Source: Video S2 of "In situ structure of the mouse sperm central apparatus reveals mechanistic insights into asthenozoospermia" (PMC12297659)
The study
The authors use cryo-electron tomography and structure prediction to model the central apparatus, the central pair of microtubules and attached proteins inside the axoneme of the sperm flagellum. They also made mice lacking one of its proteins, CFAP47, by CRISPR-Cas9 deletion of exons 2–50 of Cfap47, and examined their sperm.

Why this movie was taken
It accompanies the comparison of sperm from wild-type and Cfap47-knockout (KO) males, which were also measured with a computer-aided sperm analysis system. Two light-microscope recordings are shown side by side, separated by a dashed vertical line: left, sperm from wild-type mice; right, sperm from Cfap47-KO mice. These labels are printed on some frames but not all. No fluorescent marker is described; the images appear to be transmitted light, and colour tints carry no stated meaning. The paper does not state the exact optics, magnification, frame rate or playback speed for this movie, and the frames shown have no clock or scale bar.

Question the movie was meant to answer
How do sperm from wild-type and Cfap47-KO mice compare in whether and how they move?

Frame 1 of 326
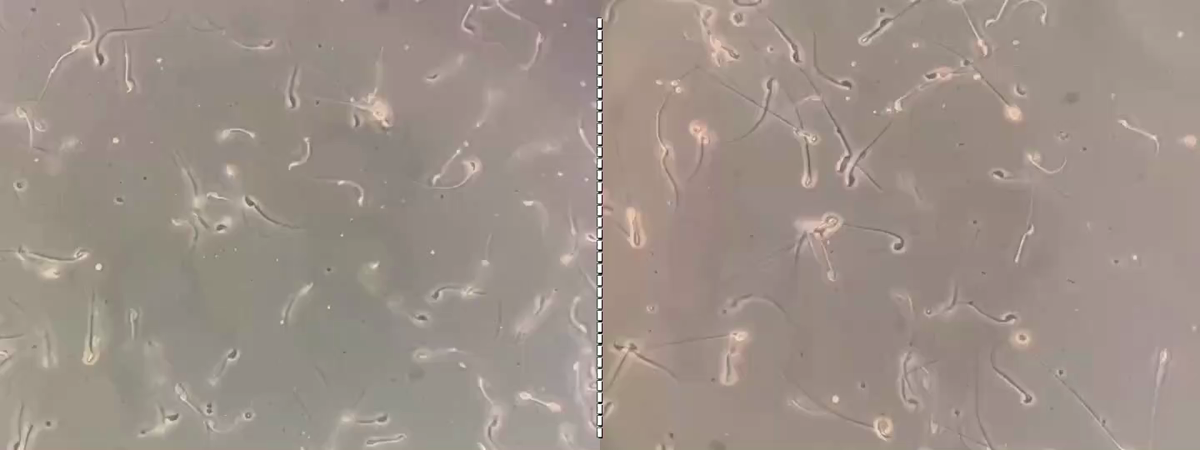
These are mouse sperm, each with a hooked head carrying the compact nucleus, a mitochondria-packed midpiece and a long flagellum that pushes the cell forward. Inside the flagellum runs the axoneme, nine doublet microtubules around a central pair. Known from other work, dyneins burn ATP to slide neighbouring doublets, and anchoring at the base turns sliding into bending. The central apparatus, acting through the radial spokes, is thought to help select which dyneins are active, so that bends alternate and travel toward the tip. CFAP47 belongs to that apparatus, so the knockout tests whether the flagellum can still organise a propulsive beat without it.

Both genotypes have built heads and long tails, so at this resolution loss of CFAP47 has not prevented flagellum assembly; internal axonemal defects would be invisible here. Many wild-type flagella are curved, and several fade or smear along their length, as expected if they are beating or swimming through the focal plane. More knockout tails lie sharply outlined and fairly straight, though some are curved, and a few cells are clumped by their heads in both samples. This hints at stiller mutant flagella, but focus depth or surface sticking could also explain it, and one frame cannot show movement.

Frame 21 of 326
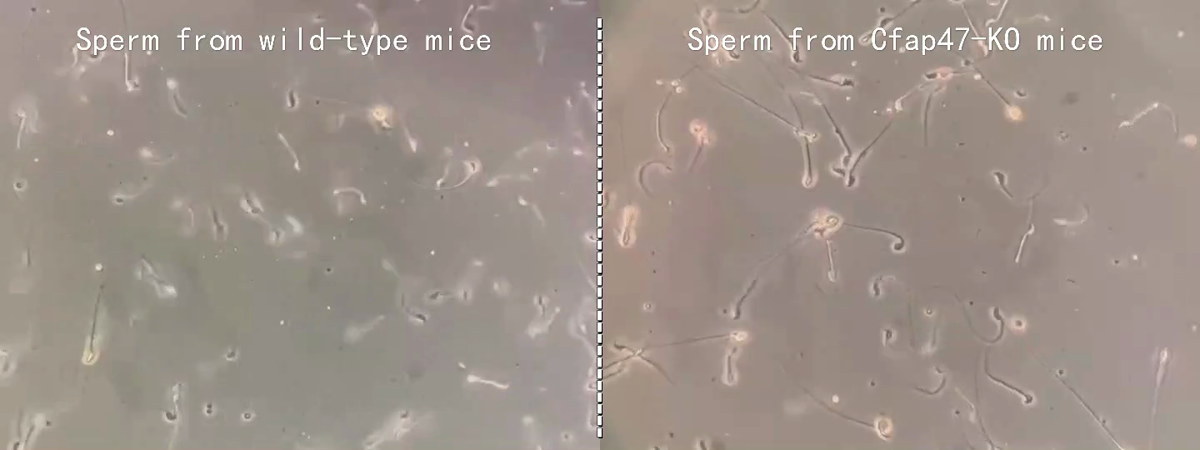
Wild-type flagella are turning dynein sliding into repeated, propulsive bends: most free cells have left their earlier places or changed shape within a few frames, while others enter or drift out of focus. Not all advance. One cell to the right of centre seems held near one end while its tail swings from side to side, and a looped cell nearby keeps its place, so attachment can stop progress without stopping the beat.

Many knockout sperm, by contrast, keep the same position and almost the same tail outline throughout, including several long, straight ones. But the population is not paralysed. A cell below the central clump is strongly curved midway and then nearly straight, some lower cells change shape and position, and a few others appear or vanish. Dyneins can therefore still bend at least some flagella without CFAP47; probably beat initiation or coordination has become unreliable. Sticking or cell death could account for some of the still cells.

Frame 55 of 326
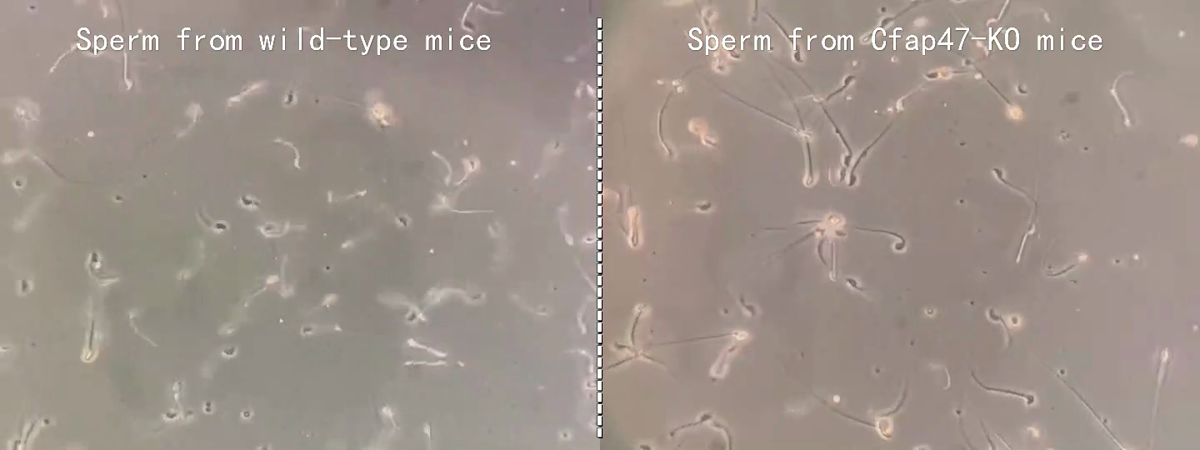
Wild-type flagella keep bending even when the cell cannot advance, which separates axonemal activity from progress. The held cell right of centre still swings about its fixed end, and the tethered cells just above it repeatedly change curvature. Free cells turn over between successive views, as expected for brisk swimming. A few wild-type sperm, including a straight one at lower left, remain in place.

Because tethered wild-type tails beat, holding at one end alone cannot explain the many motionless knockout tails, though adhesion along the whole tail or cell death could. One knockout tail beside the central clump keeps the same curve throughout.

Some mutants do make headway. Two sperm below and right of the clump move headfirst up to it, each by several head lengths, and stop there, while suspended specks nearby hardly shift, so weak thrust is more likely than drift. Below and left of the clump another mutant alternates between a deep curve and a nearly straight tail without leaving its place, and a bent cell at upper right opens out. Mutant dyneins can thus bend the tail and sometimes propel the cell, but slowly.

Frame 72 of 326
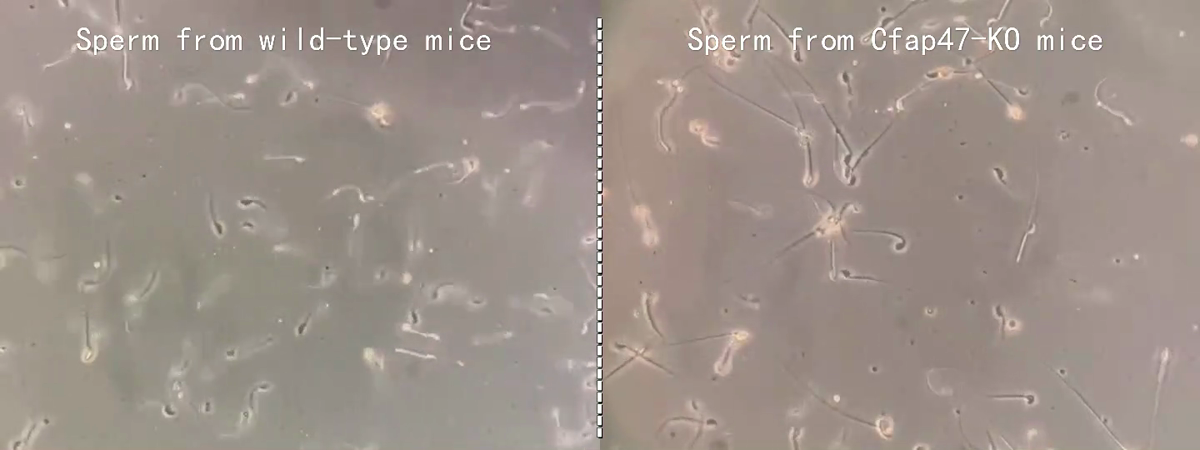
Wild-type dyneins keep alternating the direction of bending: one sperm near mid-field holds its place while its flagellum goes from arched to nearly straight and back to arched about every three frames. Most free neighbours have been replaced or have turned, so propulsion remains brisk. The two short, straight cells beside the held pair show no bending and only shift and tilt slightly.

Loss of CFAP47 does not abolish large bends. The knockout sperm below and left of the central clump curves its long tail into a deep U, opens it, and curves it again with its head near the same spot; by the end of the interval only its head is in focus. Each bend lasts several frames, longer than a whole wild-type cycle. At centre-right and lower right, two mutant tails change shape while their heads stay put, so attachment probably accounts for some of their lack of progress. Yet the curved tail beside the clump and many long, straight ones still do not change. The mutants thus range from inert to slowly bending, which favours unreliable beat initiation or coordination over a uniform loss of dynein force.

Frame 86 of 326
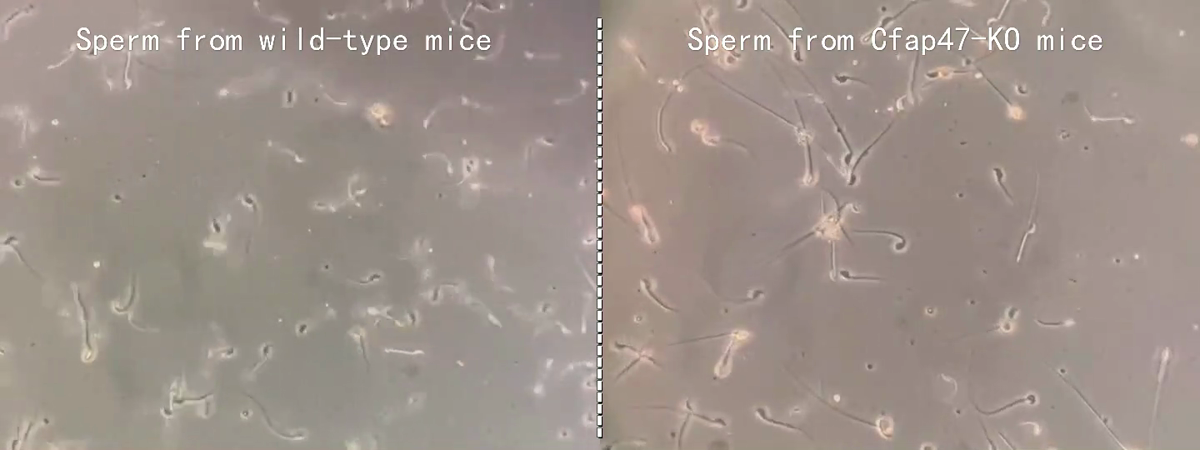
Wild-type flagella are now visibly converting bending into forward movement. One sperm near mid-field comes into focus and edges steadily headfirst for several successive views, its tail changing curvature behind it. Just below, another cell stays at one spot while its head swings back and forth, so beating continues without progress, probably because it is attached to the surface. The slower progress of the first cell may reflect drag near the surface, since most free neighbours have left.

The knockout cell below and left of the central clump again curves into a U and opens at nearly the same place, at times with only its head in focus. At lower right, a mutant tail changes from nearly straight to bent around a stationary head, and a curled tail on the clump's upper side also flexes. Mutant dyneins thus still generate bending, with little net thrust in these cells, whereas the curved tail on the clump's right and the long straight tails remain inert. Uncoordinated beating or attachment could explain the active cells' poor progress.

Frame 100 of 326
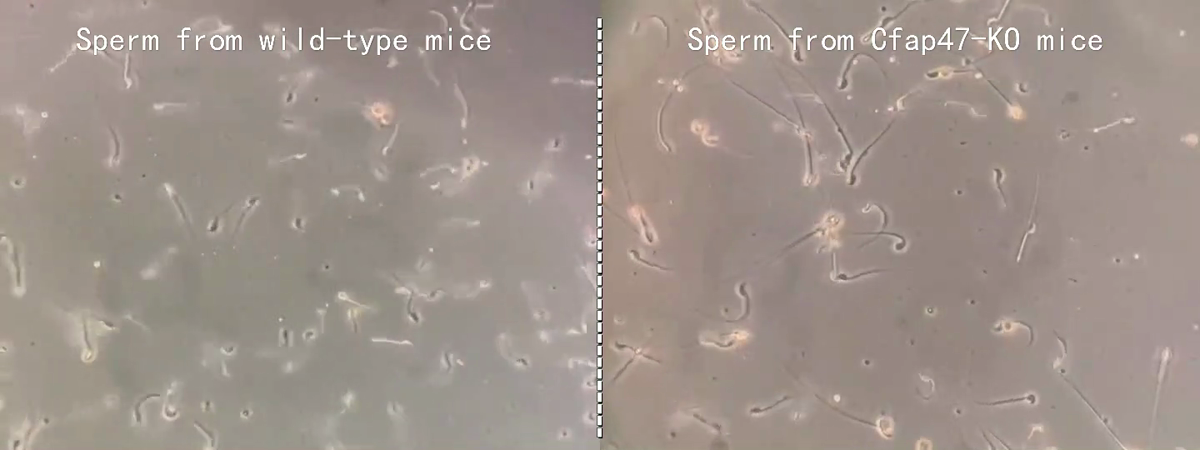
Some knockout flagella are bending repeatedly, so CFAP47 is not essential for dyneins to drive bending and then release it. The mutant sperm below and left of the central clump goes from a deep curve to nearly straight and back to a hook while staying close to one spot. Such a beat, with bends that probably fail to travel effectively or balance each other, would yield little thrust, though a tethered head would look similar.

On the clump itself, a sperm at the upper side curls and straightens and then shifts to the clump's right, where its curled tail crosses the still one, and the tail at the lower edge swings. The curved tail on the right and several long, straight mutants still do not change.

Wild-type sperm again show that tethering preserves beating: one near mid-field alternates between straight and arched in place about every three frames, while most free neighbours are replaced between views. The clearer differences are therefore in progress, in the fraction of active cells and probably in the pace of bending, not in the ability to bend.

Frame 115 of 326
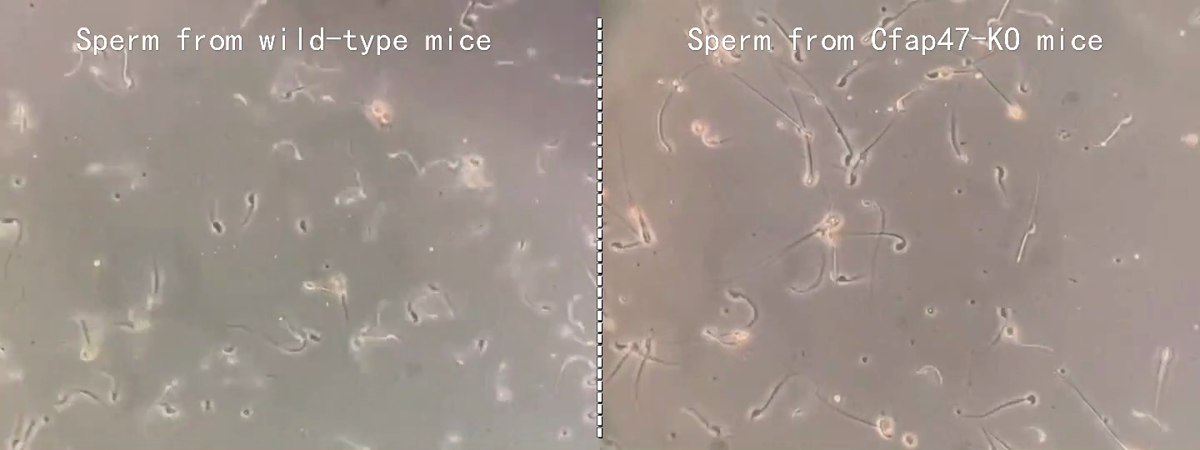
Wild-type flagella are again turning bending into net thrust: one free sperm to the right of the held pair advances headfirst across several successive views, its tail trailing and changing shape, while most other free cells are replaced. The two attached cells near mid-field keep their heads in place as their tails bend. The short straight cell beside the held pair stays rigid and slides slowly tail-first, as a passive body would in a gentle flow, so some wild-type sperm are inactive too.

In the knockout, dyneins drive large bends with little gain in position. The sperm below and left of the central clump holds a hook for several frames, snaps open, and is now hooked again near the same spot. The sperm that moved to the clump's right uncoils from a tight curl into a long straight tail lying across the neighbour's still tail. Another mutant above and right of the clump straightens and shifts headward, then turns back, so some displacement is possible. Several long mutant tails remain fixed. Poor bend coordination remains likely, with attachment adding to it.

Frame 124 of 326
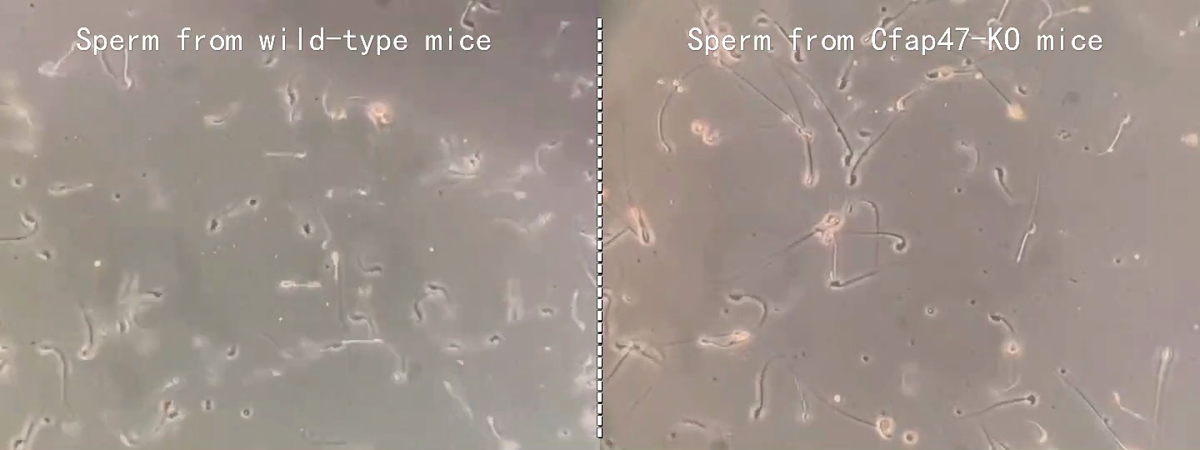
Wild-type flagella keep producing bends that carry free cells along. A sperm entering focus above the held pair's right side moves headfirst, then slows and bends sharply, perhaps turning or meeting the surface. The two attached cells near mid-field repeatedly change curvature in place. The short straight cell of the held pair tilts without bending, so it is probably being moved passively by its neighbour or the fluid.

In the knockout, dyneins still drive bending that is mostly spent in place. The sperm lying across the clump's right-hand tail folds into a loop, then opens into a broad arch as its head creeps toward the clump; the tail beneath it does not move. The centre-right cell curls around its fixed head and reopens. The one below and left of the clump builds a hook over several frames, snaps nearly straight within a frame or two, and hooks again. The mutant above and right of the clump curls and fades near the same spot, so it is not swimming steadily. Long straight tails remain still, so reduced activity and ineffective bending coexist, with attachment a possible contributor.

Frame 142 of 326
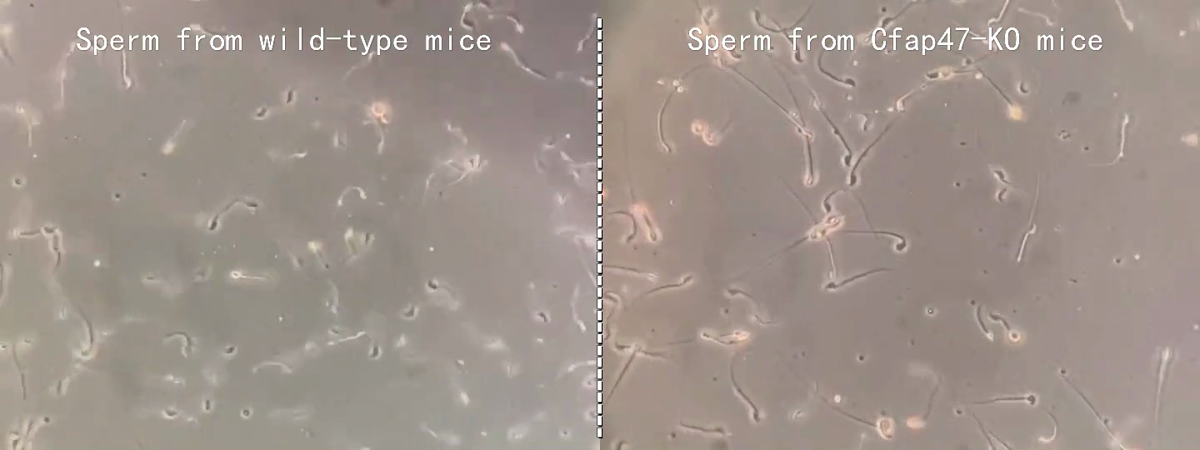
Wild-type axonemes are sustaining both propulsion and beating in place. A short, straight sperm with a bright head near mid-field advances steadily headfirst across every successive view. It moves about three times faster than the suspended specks, which drift slowly the same way, so it is probably swimming with some help from flow. Its bends are probably too small, or lie too much in depth, to see. It is not the rigid cell sliding tail-first, which trails well behind it. To its upper left, an attached sperm keeps its head fixed while its tail swings upright, hooks sharply, then sweeps outward.

In the knockout, the cell below and left of the clump repeatedly hooks and snaps open, gaining no ground. The sperm that had looped over the clump's right-hand tail arches its way up to the clump's upper side, a shift of only a few head lengths. Another long mutant comes in from the left and moves headfirst toward the clump, its tail trailing behind, so some mutants still produce thrust. Several straight tails stay inert.

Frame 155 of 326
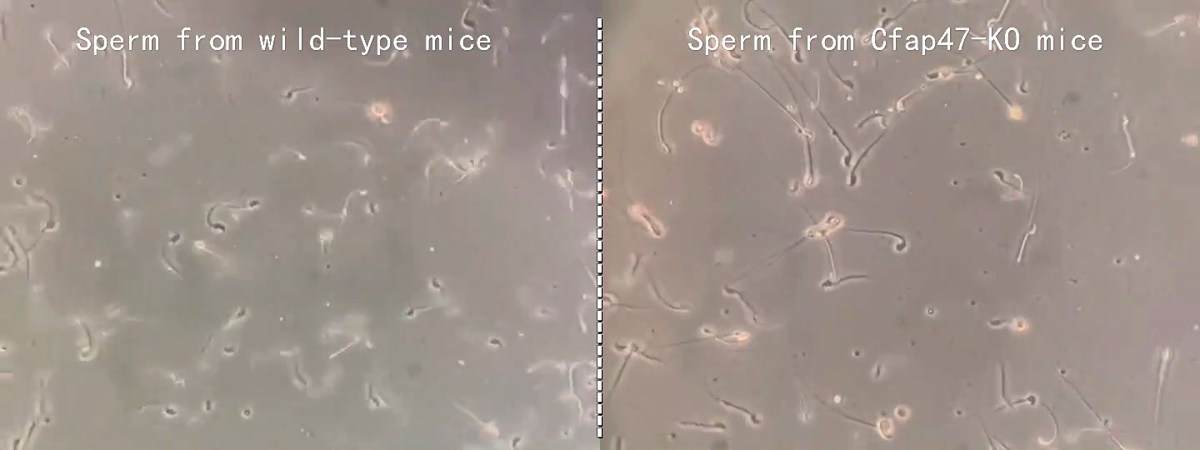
Wild-type axonemes keep delivering thrust even in slow cells: the short, bright-headed sperm is still advancing headfirst and has veered toward the attached cell above it. Its head leads through the turn and it outpaces the drifting specks, which strengthens the case for active swimming, though its tail still looks nearly straight. The attached cell keeps one end fixed while its body straightens, arches and finally folds into a tight S, and faster free cells come and go around both.

Mutant dyneins again produce strong curvature that often gains little ground. The centre-right cell throws its tail over its stationary head into a loop and then reopens, and the cell below and left of the clump arches repeatedly before extending. At lower right, an angled outline appears when a second sperm comes to lie across a straight one, so it is an overlap rather than a fixed bend. The mutant that came in from the left does travel: it keeps moving headfirst, passes above the hooking cell and nears the clump, several head lengths farther on. The long straight tails are unchanged.

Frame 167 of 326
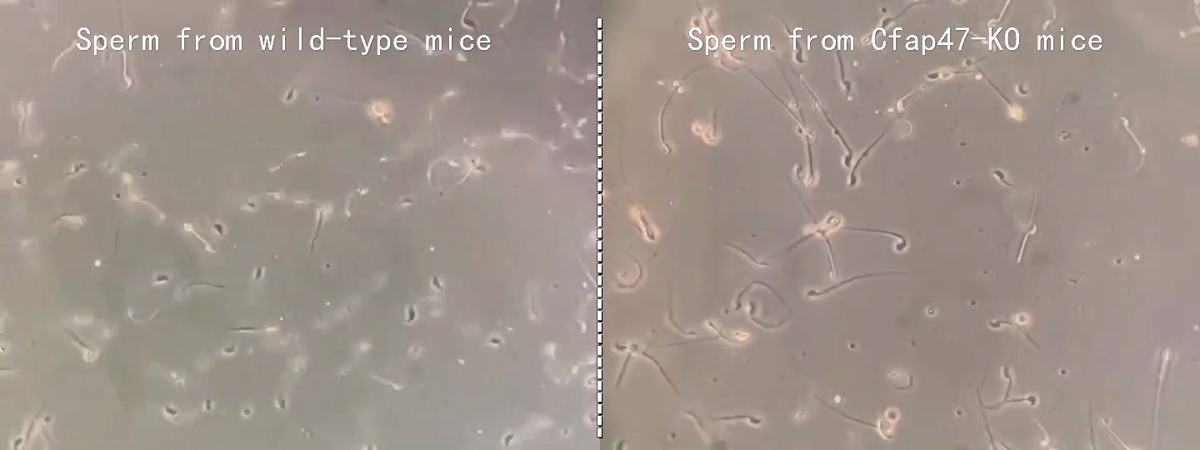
Wild-type flagella keep most free cells moving fast enough to be replaced between views, but the short, bright-headed sperm has stopped. It reached the attached cell and then lay straight and almost fixed, so it probably stuck there or met resistance. The attached cell beside it still swings its tail from folded to upright around its fixed head. To its right, another wild-type sperm brings a long, nearly straight tail into focus that only tilts while its head creeps forward, so near-straight flagella occur here too.

In the knockout, the cell at the clump's lower edge undulates gently and creeps headfirst by about a head length or two, pulling away from its fixed neighbours. Suspended specks on this side drift much more slowly, so some mutant axonemes apparently produce net thrust, though weakly. The mutant that crossed from the left is also still edging headfirst along the clump's left-hand tails. The cell below and left of the clump instead opens and recurls into a wide loop in place, and the centre-right tail arches around its stationary head. Long straight tails remain inert.

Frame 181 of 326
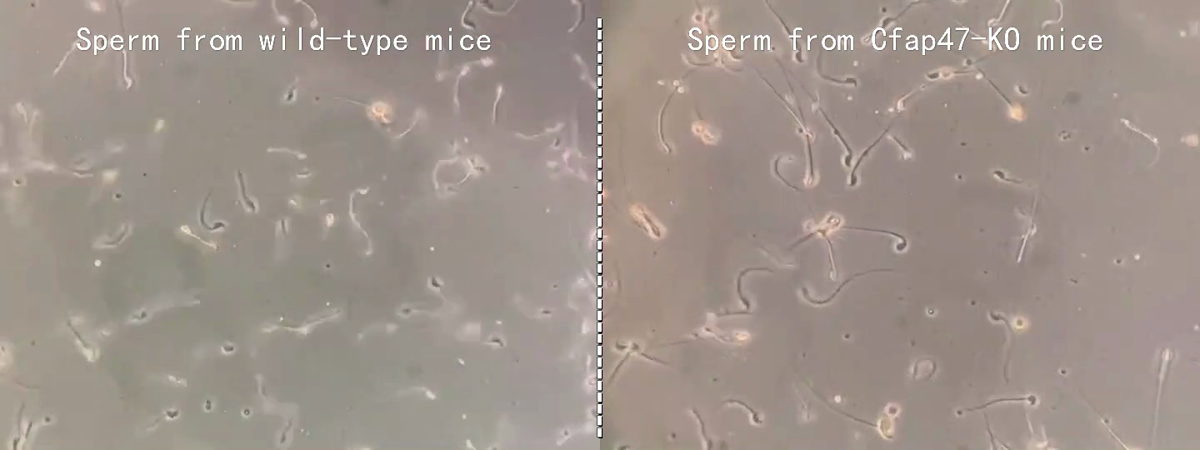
Wild-type axonemes keep reversing their bends quickly even when the cell is held. The attached sperm beside the stalled, bright-headed cell swings its tail through upright, tilted and arched shapes, and a neighbour just above and to its right goes from straight to J-shaped and back about a nearly fixed end. The bright-headed cell itself has not moved on, which fits sticking, while free cells around it are replaced.

In the knockout, the cell at the clump's lower edge folds, then reopens into a broad arch with only a small further shift of its head, so its thrust is weak. The mutant that crossed from the left keeps advancing headfirst along the clump's left side, by about two or three head lengths. Above the clump, a hooked tail beside the paired heads opens into a wider C with its head nearly stationary, and the cell below and left of the clump unwinds from a loop into an S. Mutant dyneins can thus bend and release the tail repeatedly and sometimes move the cell, but probably without the coordinated propagation needed for brisk progress; tethering remains an alternative. Several long tails stay straight.

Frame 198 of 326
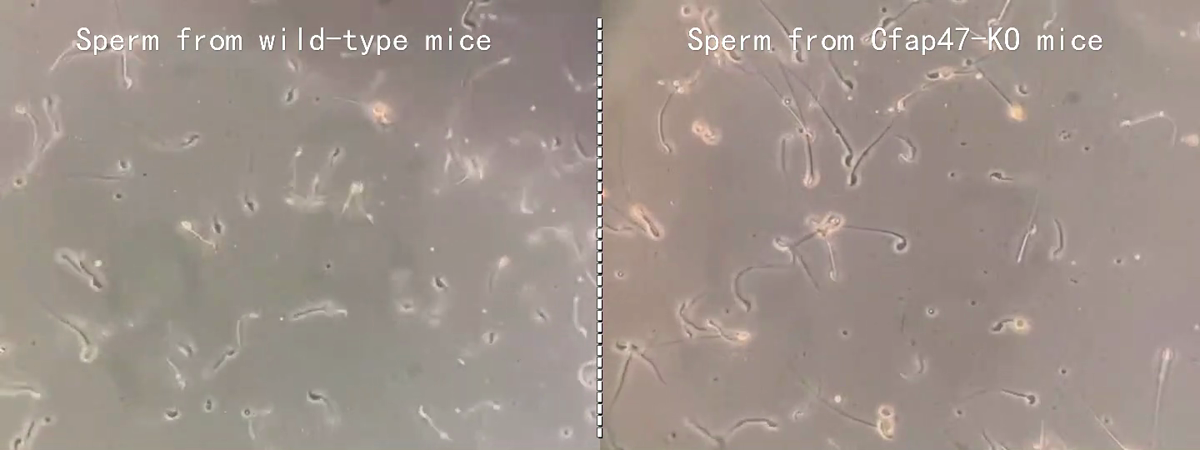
Some mutant axonemes are producing weak net thrust. The knockout cell at the clump's lower edge tightens its broad arch, turns its head up along the clump and moves round to the left side, a displacement of several head lengths. There it meets the mutant that had crossed from the left, so two heads now lie together against the clump. The clump is anchored and cannot report flow, but suspended specks drift far less than these cells move.

Elsewhere, mutant dyneins bend and release tails with little gain. The C-shaped tail above the clump widens and then narrows to nearly straight, the centre-right tail folds from downward to sideways around its stationary head, and a right-hand cell hooks and flattens in place. Long straight tails stay inert.

Wild-type axonemes still beat when held: the looped cell at right repeatedly opens and refolds around its fixed end, while free neighbours are replaced between views. Attachment thus suppresses progress in both genotypes, but among mutants inactivity and ineffective bending are much more common.

